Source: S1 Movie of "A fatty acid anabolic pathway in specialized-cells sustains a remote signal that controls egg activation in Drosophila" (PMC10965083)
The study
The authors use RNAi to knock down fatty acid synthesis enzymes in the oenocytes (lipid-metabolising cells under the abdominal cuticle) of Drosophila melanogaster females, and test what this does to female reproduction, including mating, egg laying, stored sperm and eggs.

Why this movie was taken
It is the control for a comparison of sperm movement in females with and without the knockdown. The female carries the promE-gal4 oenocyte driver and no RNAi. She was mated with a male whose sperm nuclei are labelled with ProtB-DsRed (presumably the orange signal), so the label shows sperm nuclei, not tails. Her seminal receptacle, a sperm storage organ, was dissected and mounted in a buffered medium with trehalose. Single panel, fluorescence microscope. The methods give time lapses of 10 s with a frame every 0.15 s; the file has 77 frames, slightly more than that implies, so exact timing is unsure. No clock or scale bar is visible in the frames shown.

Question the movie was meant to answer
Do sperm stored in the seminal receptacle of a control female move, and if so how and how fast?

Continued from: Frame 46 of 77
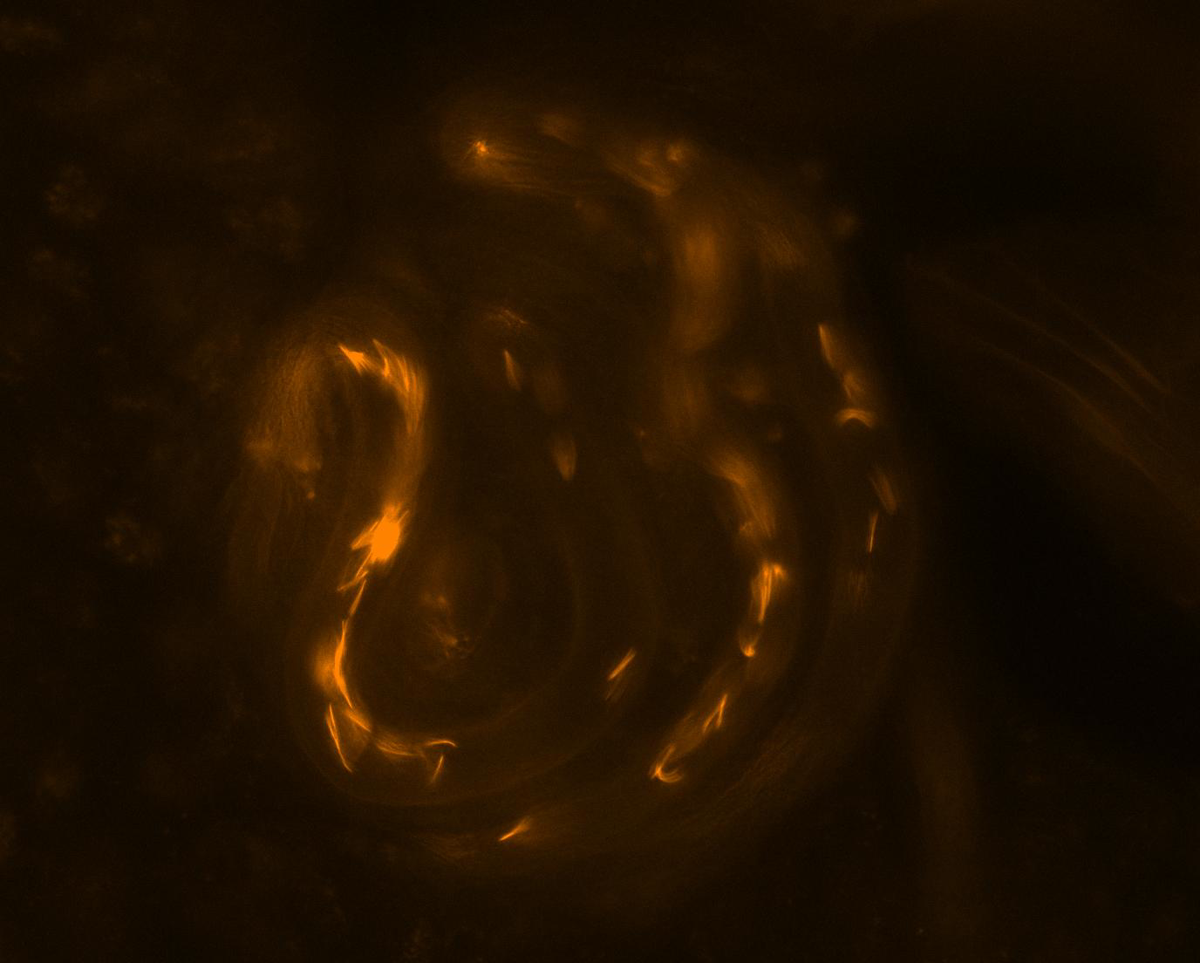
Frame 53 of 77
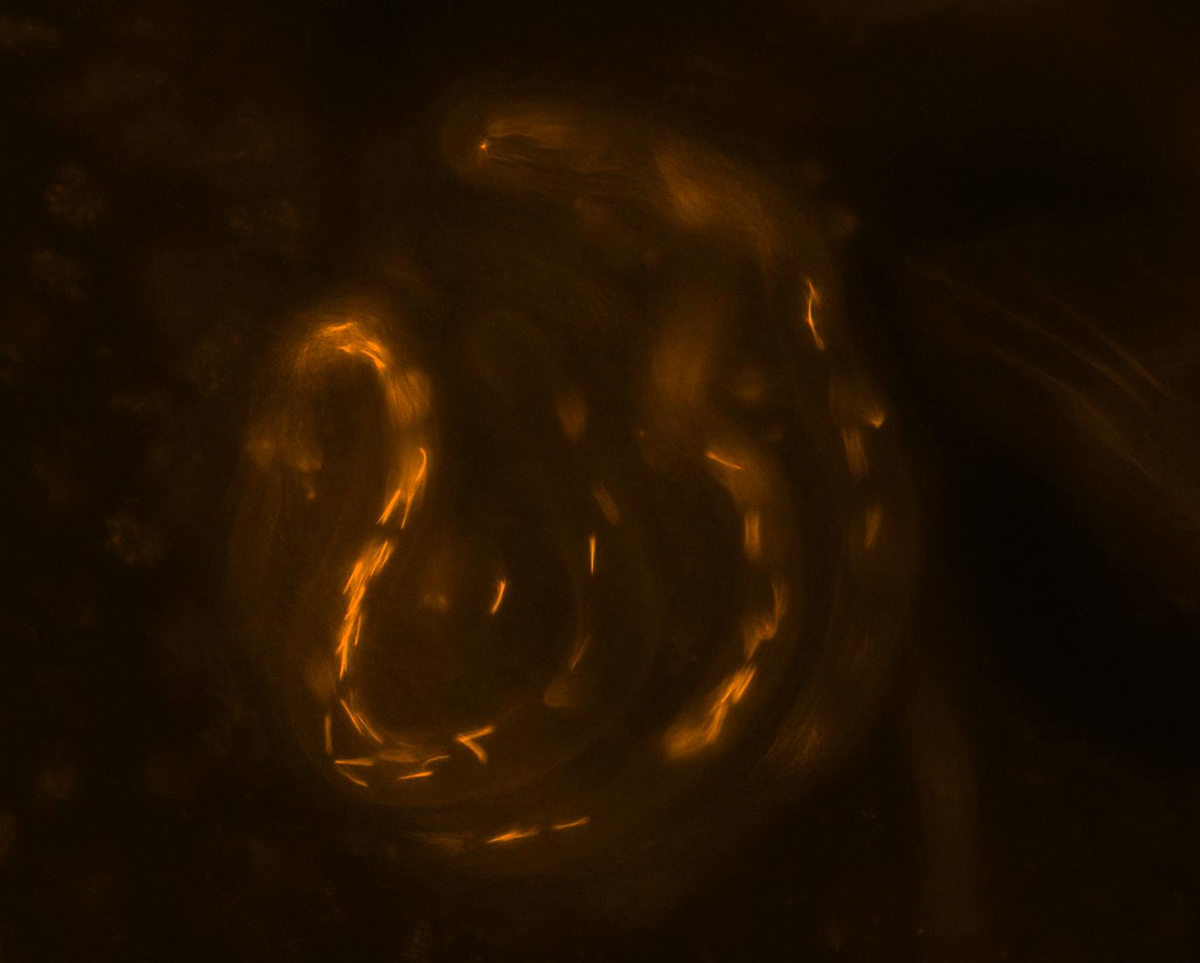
The hold-up at the foot of the left arm is clearing, and its sperm again enter the right arm. The dense knot at the kink draws out into mostly lengthwise heads, while curled heads at the base give way to single heads that climb at more than one head length per frame. One apparently crosses a fast descending head. Crowding there is therefore temporary, although new crossed and V-shaped heads now mark the base.

Higher up, a descending sperm passes the stalled one, then slows sharply, while the stalled head creeps upward. One sperm can therefore change speed within a second or so, probably through altered beating or contact with other tails.

In the middle loop, a straight head leaves the hook's position and continues around the lower bend, followed by others, so a folded sperm may also go on rather than reverse. Another hook soon forms a little farther back. In the outer loop, whose traffic had run down, a head now appears to drift up at about half a head length per frame.

Below the left arm's upper bend, a crosswise head holds its place for several frames as others stream past. A lone head also glides into focus inside the U, probably in another coil at a different depth.

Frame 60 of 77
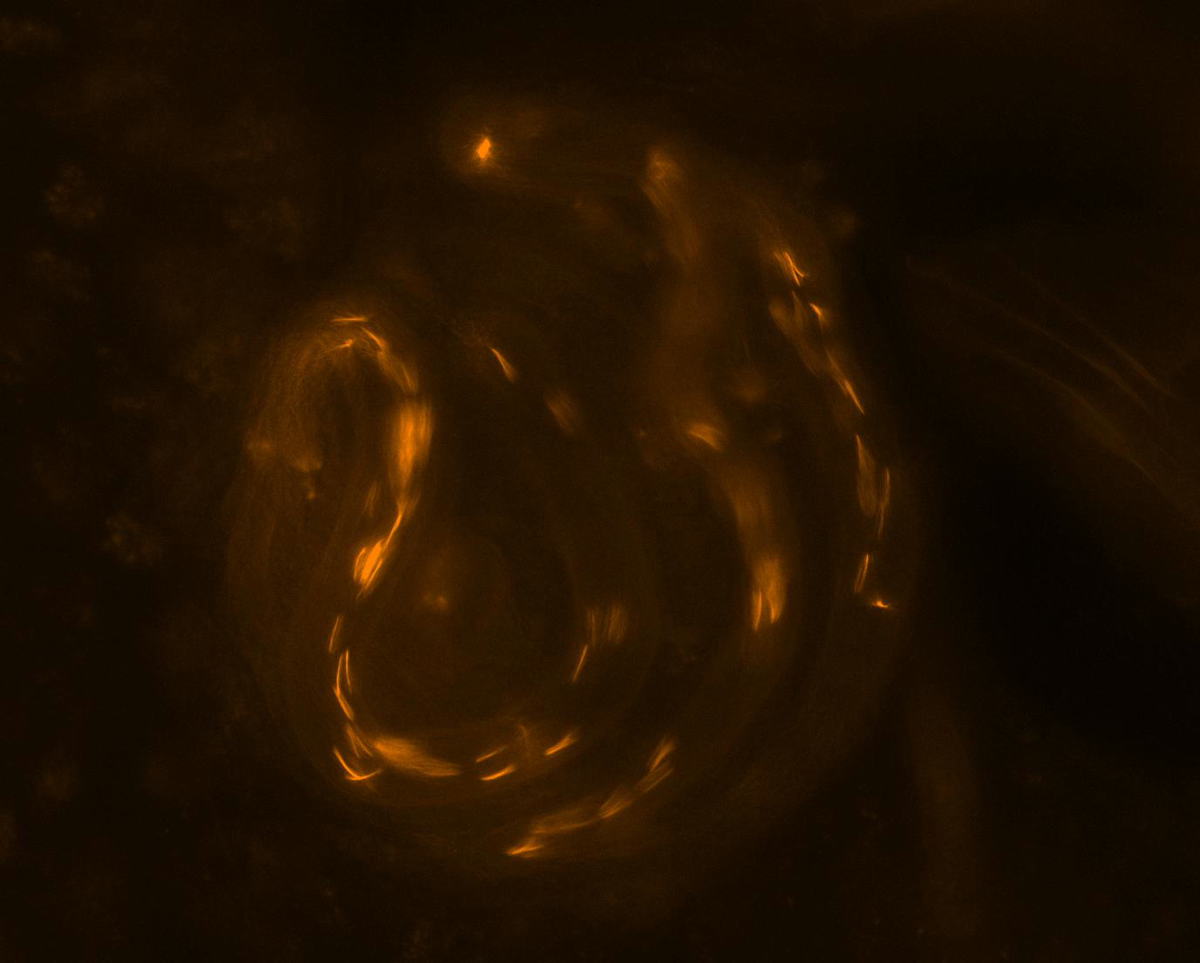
Sperm leave the former hold-up in both directions. Some clear the base of the inner loop: by frame 57 mostly lengthwise heads span it, and a climber enters the right arm at about one head length per frame. But the dense bundle in the left arm turns back and swims up toward the upper bend at about half a head length per frame, passing heads that go on down, so the jam ends partly by reversal. The previously creeping head in the right arm probably moves up and away, though focus makes its identity uncertain.

In the middle loop, a bundle can be followed around the lower bend into the lowest stretch at slightly under one head length per frame, leaving a gap behind. The bend is a passage, and the two stretches are one tube.

In the outer loop, a lone head swims up at about three-quarters of a head length per frame while a loose train comes down, so traffic there is now two-way. A folded head near the leading edge of that train holds its place for most of the interval.

Inside the U, the lone head shortens to a spot and disappears, probably by tilting along the viewing axis and swimming out of focus.

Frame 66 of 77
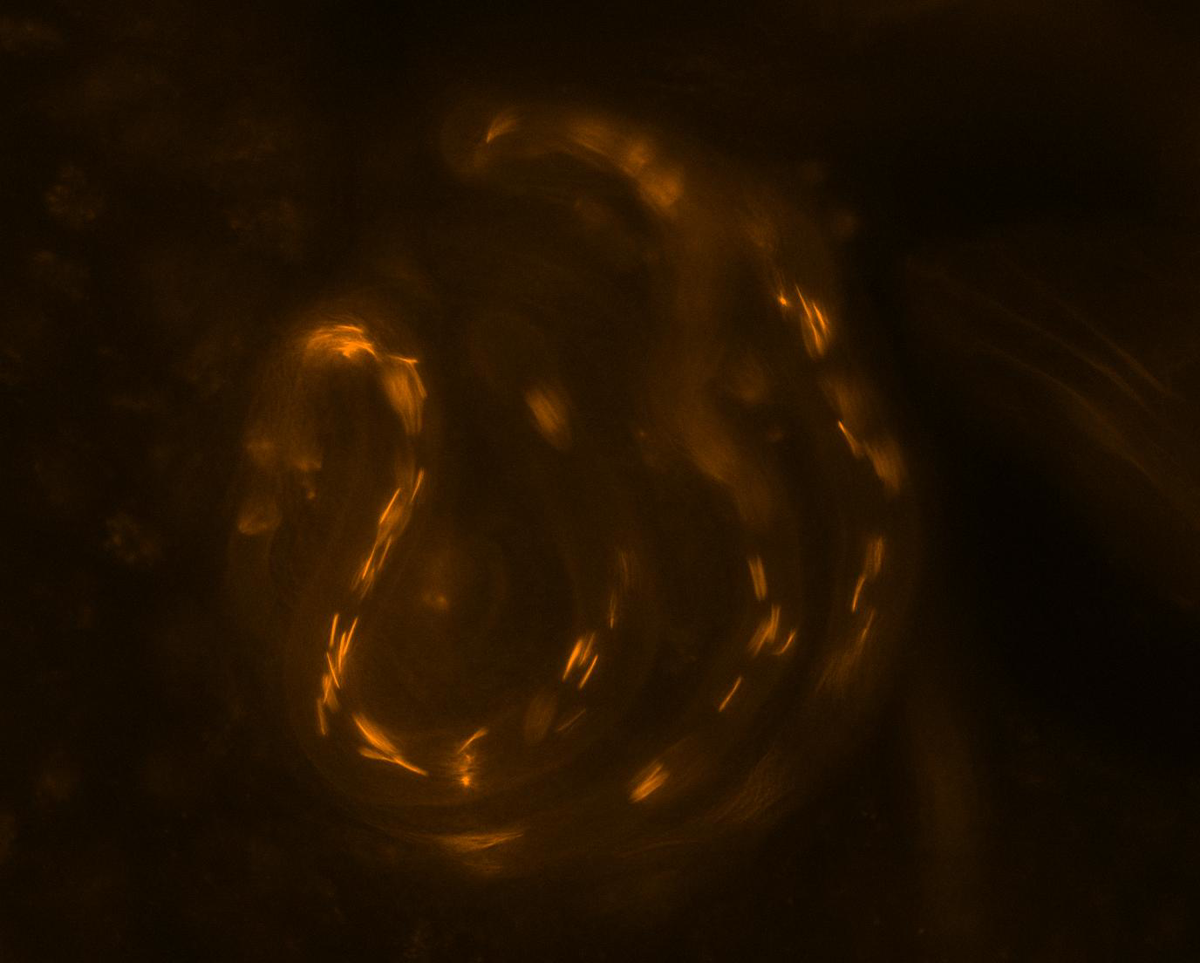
A sperm in the outer loop turns around and swims back, the clearest single-cell reversal so far. The head that had lain folded and crosswise swings lengthwise over about two frames, then moves back up the same stretch for four steps of roughly 0.6 head lengths while neighbours pass it going down. An unequal pull from its flagellum probably turned it. A swap with another head from outside the focal plane cannot be fully excluded, but the small, even steps make the match fairly good.

In the inner loop, the bundle that turned back completes its climb of the left arm and packs into the upper bend, from which it had probably come. Other sperm go the opposite way: a group rounds the base and climbs the right arm, at first about one head length per frame and then nearer half. New crossed heads form behind it, so snags recur there. Ahead, a climber folds briefly yet keeps rising at nearly one head length per frame, so folding does not always stop progress.

The middle loop's dense train stretches into small groups that round the lower bend without a lasting hairpin.

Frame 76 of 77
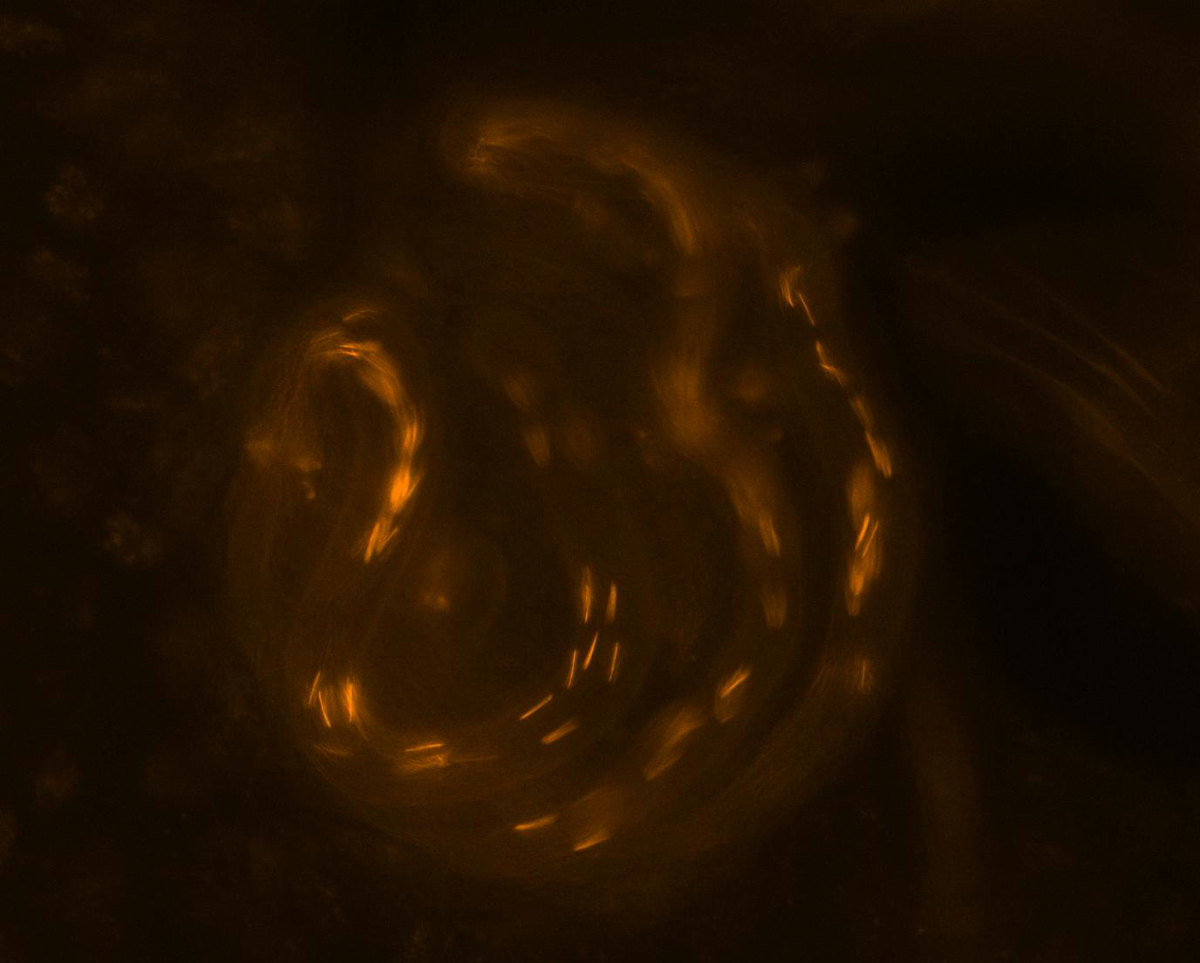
The sperm now travel both ways in all three loops. In the outer loop, a train enters from the lower end and swims up against descending sperm at about three-quarters of a head length per frame. In the middle loop, a group that had passed into the lowest stretch comes back around the lower bend at nearly a head length per frame, while single heads and small groups still go down past it. A push along one tube could not do this, so each sperm probably steers and drives itself.

In the left arm of the inner loop, heads cross and fold at the kink. By frame 76 a dense front ends there, with about three head lengths of lumen below it nearly empty. Sperm below the gap move on while those above edge back, so the gap probably opens by their separation, possibly helped by a snag or loss of focus.

Sperm beyond the gap still round the base and climb the right arm, some at about one head length per frame. Higher up, a small group folds or turns crosswise and holds its place for several frames, then lengthwise heads occupy that stretch. The outer-loop head that turned earlier can no longer be told from its neighbours.

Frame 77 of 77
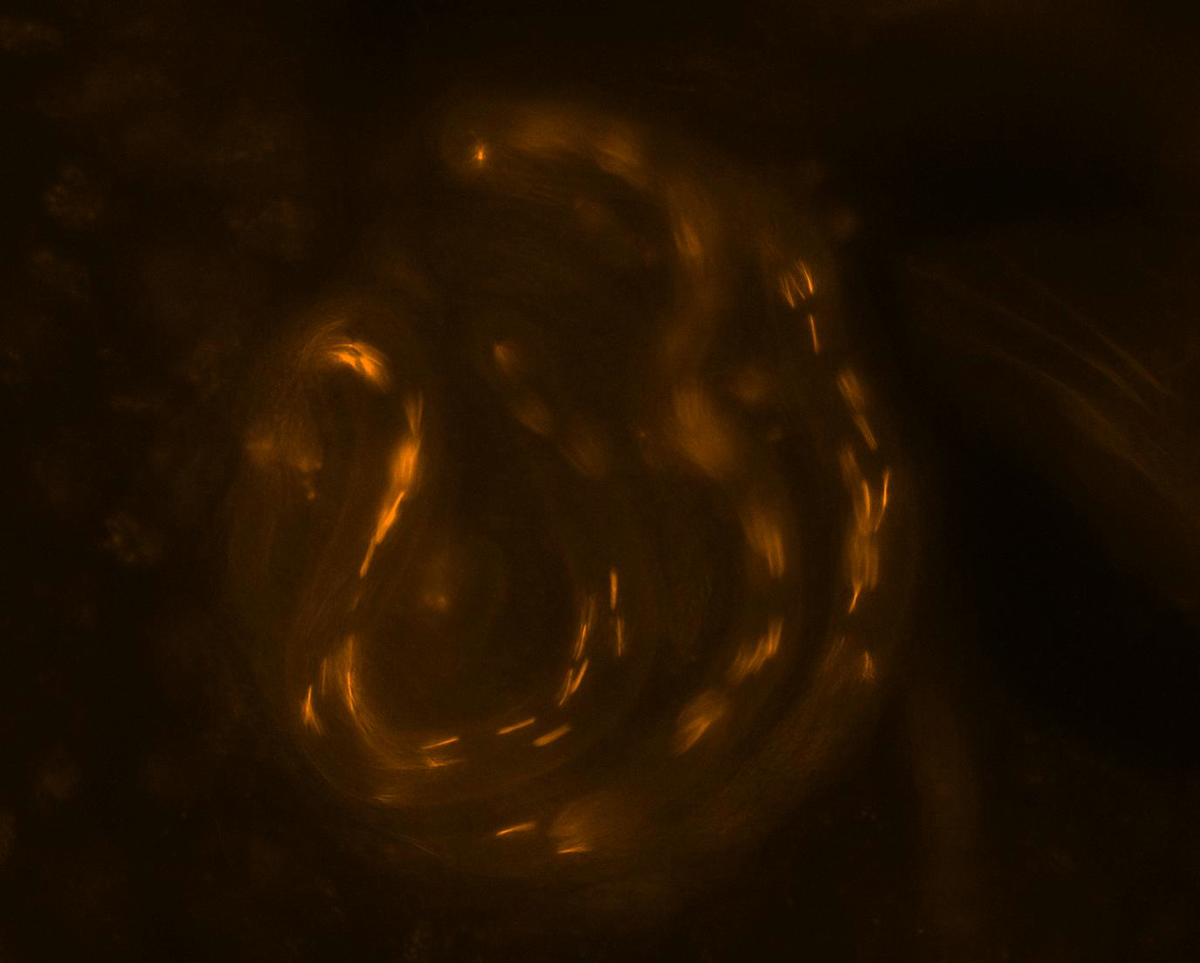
The sperm keep swimming both ways to the last frame, apparently in two streams within the right arm of the inner loop. By nearest-neighbour matching, heads on its inner side descend about 0.5 to 0.8 head lengths, while those on the outer side climb about 0.4 to 0.7. Opposite movement across one lumen again favours flagellar propulsion over flow. A single interval cannot show lasting lanes, and one head below them barely moves.

At the left-arm kink, the crowded front straightens into lengthwise heads and reaches slightly less than half a head length farther, with a fainter head beyond. A gap opens behind it at the upper bend. The train in the outer loop and the group returning through the middle loop both go on up by about a head length.

The movie thus shows motile stored sperm in this control female, commonly covering about three-quarters of a head length per frame and at most about one and a half, very roughly 45 and 90 µm/s at nominal timing, with stalls, folds and reversals. It cannot by itself show what oenocytes contribute.

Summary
The seminal receptacle, a narrow coiled tube, stores sperm for later fertilisation. ProtB-DsRed marks their heads; the long flagella are unlabelled. At nominal timing the movie lasts about 11.4 s. Sperm move from the first intervals (0–0.3 s), mostly aligned with the lumen, while the tube and its walls stay in place. They travel as loose trains whose members separate, overtake and regroup, so each probably swims by its own flagellum.

Traffic runs both ways. In the right arm of the inner loop, sperm meet and pass at about 1.2–1.5 s and again at 3.2–3.6 s, and sperm rounding the shared bend supply the upward stream from about 4.4 s. In the middle loop, trains come down for the first 3 s and pile up behind hairpin-shaped heads; from about 3.2 s much of that mass swims back up, reaching the loop's far end by 6.5 s, while other groups continue around the lower bend. Crowding at the foot of the left arm from about 5 to 7 s clears partly onward and partly by a bundle that swims back up at about 8–9.8 s. The outer loop is one-way for about the first 5 s; later a folded head turns and swims back (9.2–9.8 s) and a whole train enters upward (from about 10.2 s).

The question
The movie clearly shows that stored sperm move in this control female, and partly answers how and how fast. Heads change position against fixed walls from frame 1. Opposite passage in frames 9–11 and 22–25, overtaking in frames 32–37 and opposing trains in one lumen in frames 69–77 favour individual swimming over flow or wall squeezing. Sperm commonly cover about three-quarters of a head length per frame in either direction, and the fastest about one and a half: very roughly 45 and 90 µm/s assuming a 9 µm head and 0.15 s interval. Others stall, fold or reverse. Speed is approximate because scale and timing are unsure and heads leave focus. Flagellar beating is inferred, and one control female cannot show an oenocyte effect.

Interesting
1. Trains that change direction. Middle-loop traffic runs mainly down until about frame 22, then a large bundle goes back; the left arm and outer loop switch later. Loops do not switch together and opposed heads coexist, so this looks like sperm turning in groups rather than one contraction of the tube. In the right arm, descending heads keep to the inner side and climbing heads to the outer side in the last frames, but earlier climbers often used the inner side, so stable lanes are not supported. Longer, faster tracking in several receptacles would test whether the shuttling is regular.

2. Folding and turning. Hairpin heads collect where sperm later swim back, and the hairpin front itself slips slowly backward. In other work nearly all sperm tracked in the female tract, including the seminal receptacle, swam tail-first (PMC3098850). A trailing head pulled round behind a flagellum that has doubled back would fold just there and leave the other way. Some folded heads appear to straighten and go on instead, so folding is not proof of reversal. Folding and return are clear, their link is a guess; imaging labelled tails and heads together would test it.

3. A flickering bright point. A compact, sometimes star-like signal at the far end of the middle loop flares when a bundle runs into it (frames 43–45) and nearly vanishes in frames 63 and 68. Heads seen end-on where the tube leaves the focal plane explain this better than steady autofluorescence or tethered sperm. A z-stack would show where the tube continues.

